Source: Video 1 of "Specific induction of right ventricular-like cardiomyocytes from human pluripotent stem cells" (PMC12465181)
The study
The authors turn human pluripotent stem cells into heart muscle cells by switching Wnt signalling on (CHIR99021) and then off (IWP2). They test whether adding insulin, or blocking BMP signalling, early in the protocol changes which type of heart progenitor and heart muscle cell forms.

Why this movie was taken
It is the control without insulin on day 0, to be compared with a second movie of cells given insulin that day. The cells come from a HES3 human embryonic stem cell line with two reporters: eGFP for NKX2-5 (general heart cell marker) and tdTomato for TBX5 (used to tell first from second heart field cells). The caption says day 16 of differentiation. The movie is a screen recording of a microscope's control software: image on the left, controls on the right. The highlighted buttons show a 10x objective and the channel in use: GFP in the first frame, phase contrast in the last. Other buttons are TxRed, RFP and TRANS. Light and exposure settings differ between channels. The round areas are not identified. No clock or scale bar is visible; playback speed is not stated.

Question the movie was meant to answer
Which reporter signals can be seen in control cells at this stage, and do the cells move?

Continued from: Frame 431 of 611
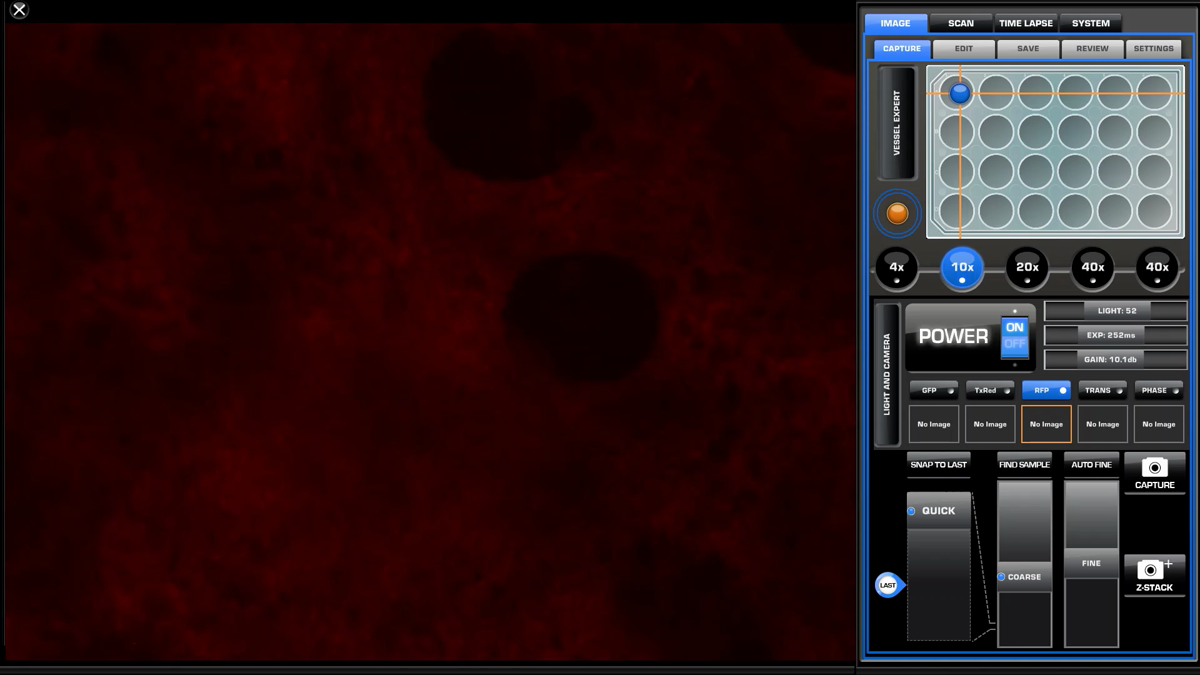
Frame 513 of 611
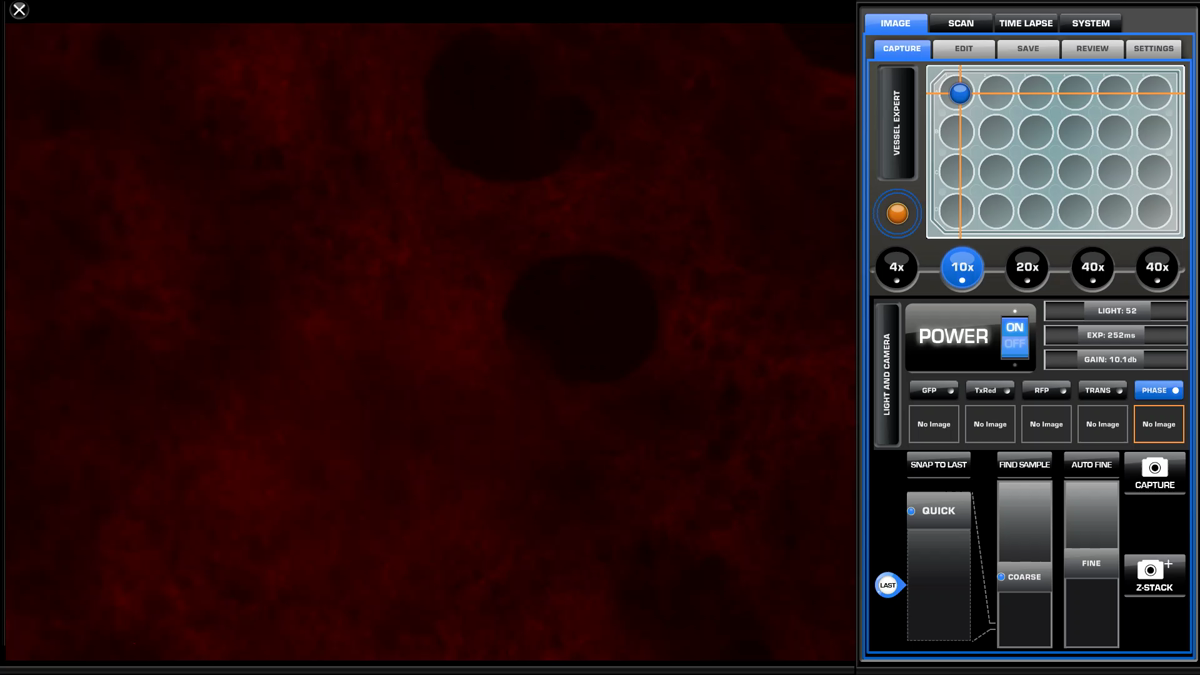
The sheet gives one more beat, tugged over from about frame 441 to 453 and then returning, before the picture freezes. The operator selects phase contrast near frame 459, but the RFP picture and its 252 ms exposure remain, so the view is held, as it was during the earlier channel change. Stillness after that point does not mean the heart muscle has stopped.

The live RFP view therefore ends with a steady rhythm of six beats seen in this channel, and with TBX5 reporter expression likely but unproven and broadly overlapping NKX2-5 eGFP at the level of regions, not single cells. Phase contrast does not depend on either reporter. It uses differences in thickness and refractive index, so cell borders and layered ridges should show the same tugs more sharply than dim fluorescence can, and the round areas may prove to be gaps or reporter-negative cells.

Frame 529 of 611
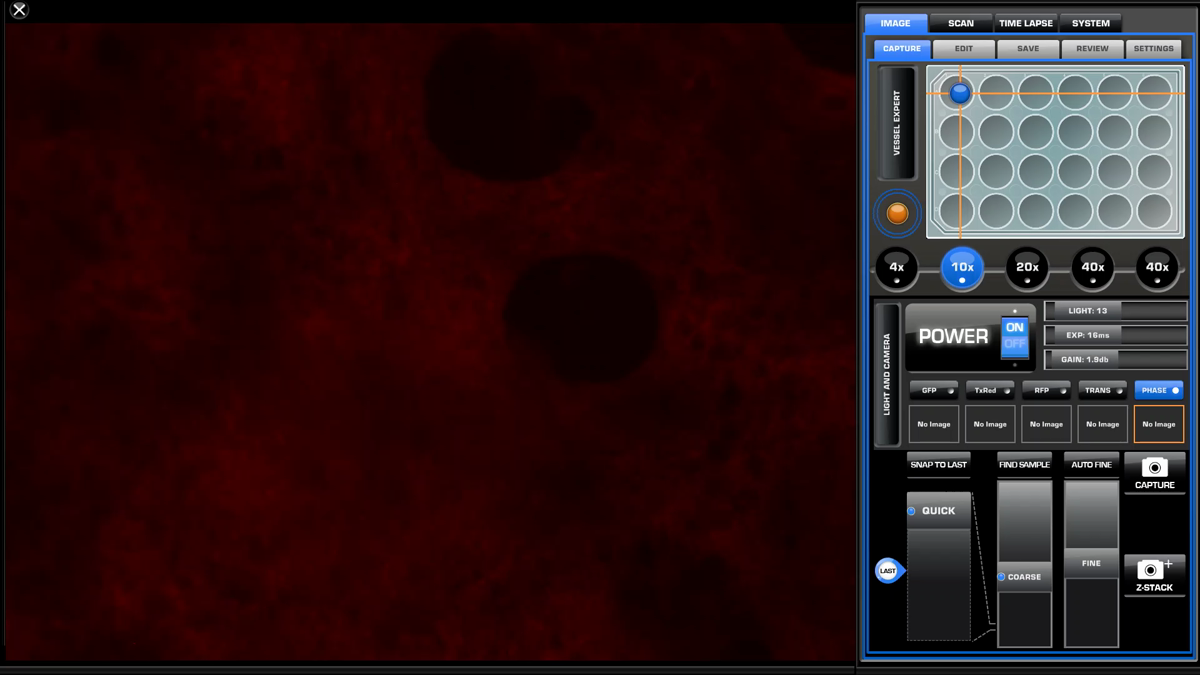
The sheet shows no biological change over these 16 frames: the strands and patches of weak RFP-channel signal and the borders of the round areas are identical. Exposure has now fallen from 252 to 16 ms, with lower light and gain, yet the signal has not dimmed. A live tdTomato image this faint would nearly vanish under those settings, so this confirms that the RFP view is held. The stillness therefore does not mean that the beating has stopped, and the steady signal adds nothing to the case for TBX5.

The phase settings suit the mechanics better. Heart muscle cells in other human stem cell cultures shorten over roughly a tenth to a few tenths of a second, so a 16 ms exposure should largely freeze motion that 252 ms smears. Once the live phase image appears, it should show more clearly how much of the sheet moves with each beat and whether the round areas move with it.

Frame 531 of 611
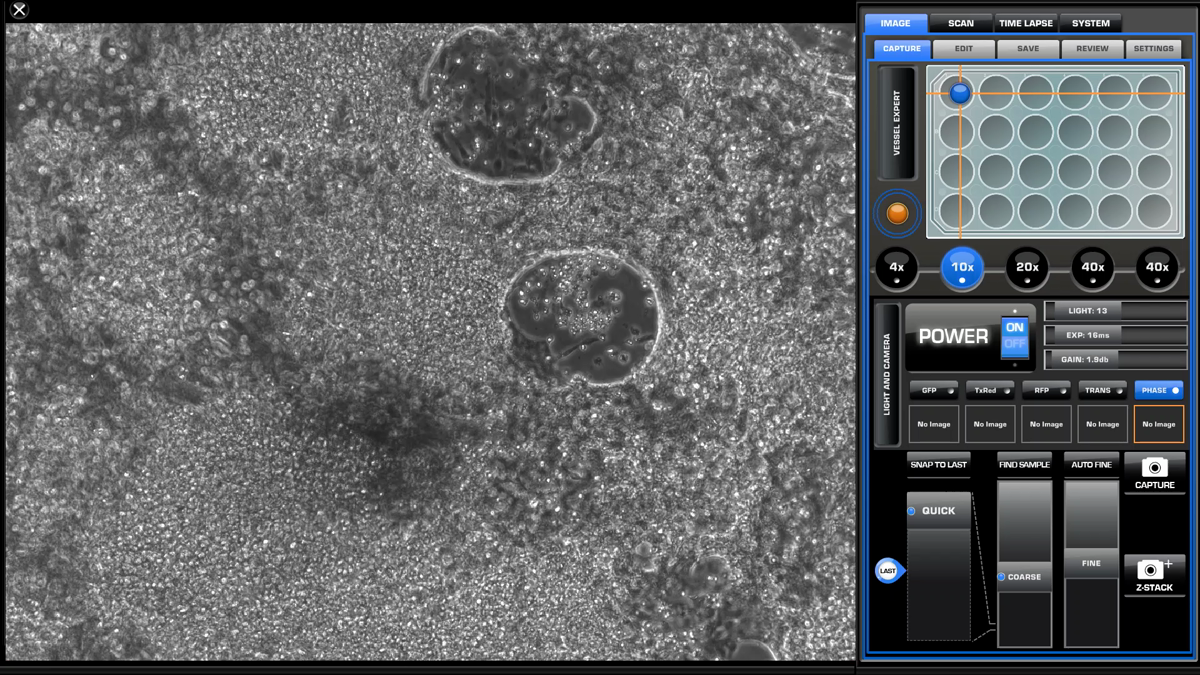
The sheet is now seen live in phase contrast as a dense, nearly continuous layer of small, tightly packed cells. The abrupt change in appearance comes from the channel switch, not from the cells. Grainy, refractile areas grade into darker, looser patches, so packing or layering varies across the sheet. That could account for some of the unevenness in the NKX2-5 and TBX5 channels.

The two round areas have a bright rim where the thick sheet ends, and a dark, smooth interior holding scattered rounded, refractile cells or debris. This favours gaps, perhaps thinly covered by flat cells, over thick reporter-negative domes, and would explain why both channels were dark there. In other cardiac cultures, such openings can form when cells die, detach or pull apart under tension, but their origin was not recorded here. The dark smudge below the central gap may be thicker or out-of-focus material. This single live image lies close to the resting position between beats, so it shows the sheet's structure more than its motion.

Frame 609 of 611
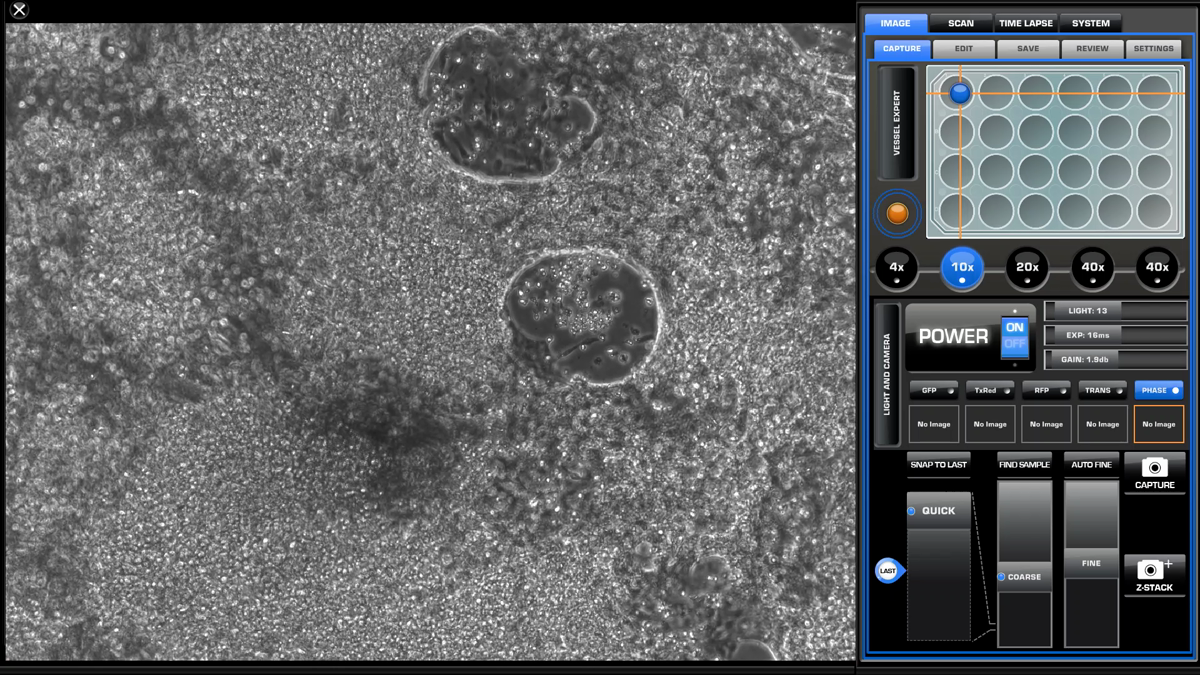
The sheet beats twice in full and starts a third beat by the end of this interval. Much of the tissue is tugged over by frame 539, swings back past rest by about 553 and settles by about 569; it is tugged again at 575–579, recoils by 587 and is back at rest by 605. At frame 609 it is once more being pulled over. The 34-frame cycle agrees with both fluorescence views, so one steady rhythm runs through the whole recording.

The movement is broad and coordinated, not confined to a patch. It is strongest across the wide expanse of sheet to one side of the gaps, where cells swing through about 3% of the central gap's width, and it is weaker but still present on the far side. The gap rims move slightly with the sheet, while the cells or debris inside the central gap do not move at all, which rules out stage drift and supports the view that the sheet is a separate, coupled layer. Neighbouring cells change spacing by only about 1–2%, so much of the motion is tissue being carried; the strongest shortening may lie partly outside the view. Phase contrast cannot tell whether the moving cells carry NKX2-5, TBX5 or both.

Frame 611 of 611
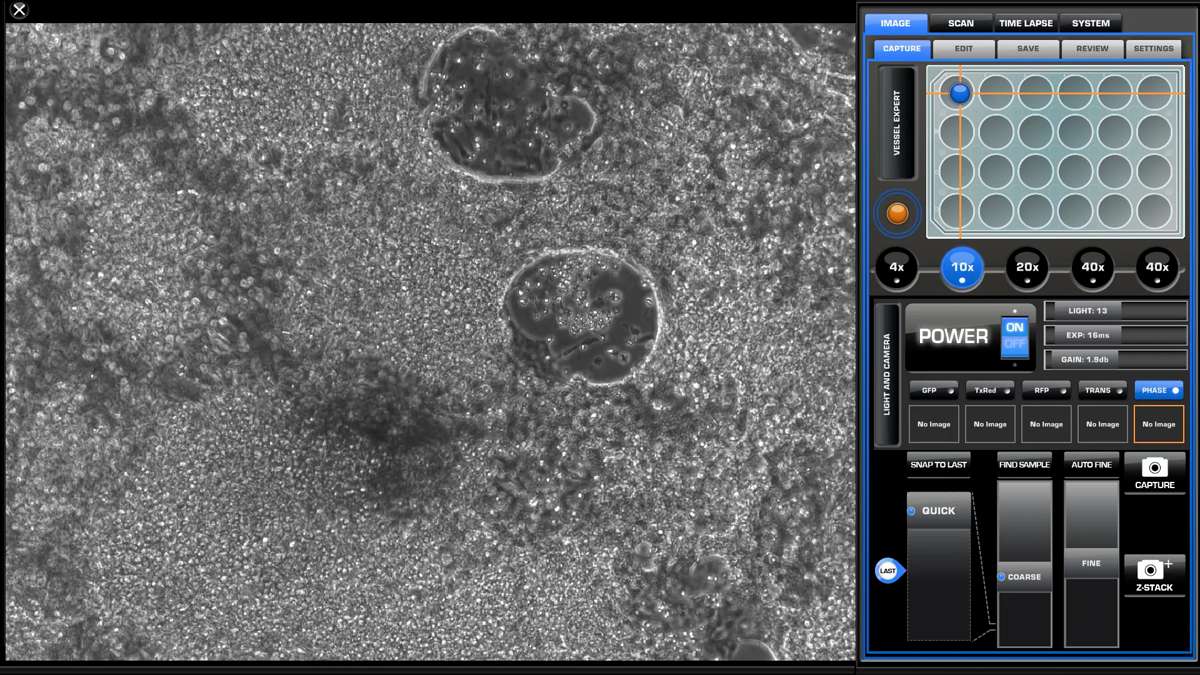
The sheet is in the middle of its third beat in phase contrast. Within two frames the pull deepens across the middle of the mobile tissue and begins to reach the far side of the gaps, while at one end of the sheet the swing has already started to reverse. That lag could be contraction spreading through coupled cells, or the camera reading its rows one after another, so I would not take a conduction speed from it. The cells or debris in the central gap stay still and the gap rims are only slightly tugged, so this is tissue motion and not the stage. The recording stops before this beat relaxes, but the two before it relaxed completely.

Overall, these control cells show clear, patchy NKX2-5 eGFP, weak RFP-channel signal that is probably but not provably TBX5 tdTomato, and regular, coordinated beating about once a second. The moving tissue includes NKX2-5-positive regions, but its cells cannot be assigned to either heart field.

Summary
This control culture is a day 16 human embryonic stem cell-derived sheet. Wnt activation followed by inhibition pushed its cells toward mesoderm and then heart. Committed cells switch on NKX2-5, and TBX5 helps separate first from second heart field derivatives. Both reporters are long-lived proteins, so they record identity, not individual beats.

The sheet beats in every live part of the recording: five beats in GFP (frames 1–171), six in RFP (269–455), and two full beats plus the start of a third in phase contrast (531–611). The cycle is 32 to 34 frames. In RFP this equals about four 252 ms exposures, so a beat lasts a little over one second. NKX2-5 eGFP was widespread, patchy and stable. The RFP-channel signal, probably including TBX5 tdTomato, was weak, broad and steady. After each channel selection the view was held (about 171–267 and 455–529), so the stillness there is not biological. Phase contrast showed densely packed cells around two probable gaps.

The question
The movie answers most of this. NKX2-5 eGFP is clear and uneven, so cardiac commitment is well supported in much of the sheet. The RFP signal is real but weak. It probably includes TBX5 tdTomato: at the same displayed RFP settings, the companion insulin movie is much dimmer, so autofluorescence alone is a less likely explanation, although only a reporter-negative control would exclude it. The two signals overlap closely by region, which does not prove co-expression in single cells.

The cells do move. A broad part of the sheet contracts and relaxes rhythmically, while material in the central gap stays still, so stage drift is excluded. In the insulin movie's live phase view, contractions are far less frequent, about 270 frames apart. One field per condition cannot establish an effect of insulin.

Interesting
1. RFP-channel signal is more even than eGFP, and regions almost dark in eGFP still show it (frames 1, 269). Some cells may carry TBX5 with little NKX2-5, or autofluorescence may fill these regions; the shared bright clusters may be double-positive or simply thicker. Confidence is low. In this type of reporter line, clusters with both reporters or with eGFP alone have been described (PMC8722677). Confocal imaging or flow cytometry of both reporters, with a reporter-negative control, would test this.

2. The gaps have smooth, rounded rims that are only slightly tugged by each beat, and contents that do not move in the central gap (frames 531–611). Tissue tension, cell death or detachment could have opened them. I am fairly confident they are thin or open areas, but not of the cause. Earlier time-lapse, viability dyes and actin staining, with or without a myosin inhibitor, would help.

3. Motion is several times larger on one side of the gaps, with only about 1–2% local change in cell spacing. The tissue may be carried by stronger contraction outside the view, or anchoring and sarcomere maturity may differ. A swing past rest in each beat could reflect regions contracting at different moments; in other sheets contraction starts from multiple sites (PMC7511828). Confidence is moderate for the pattern and low for the cause. Wider phase recording, calcium imaging, and cardiac troponin T and connexin 43 staining would test this.

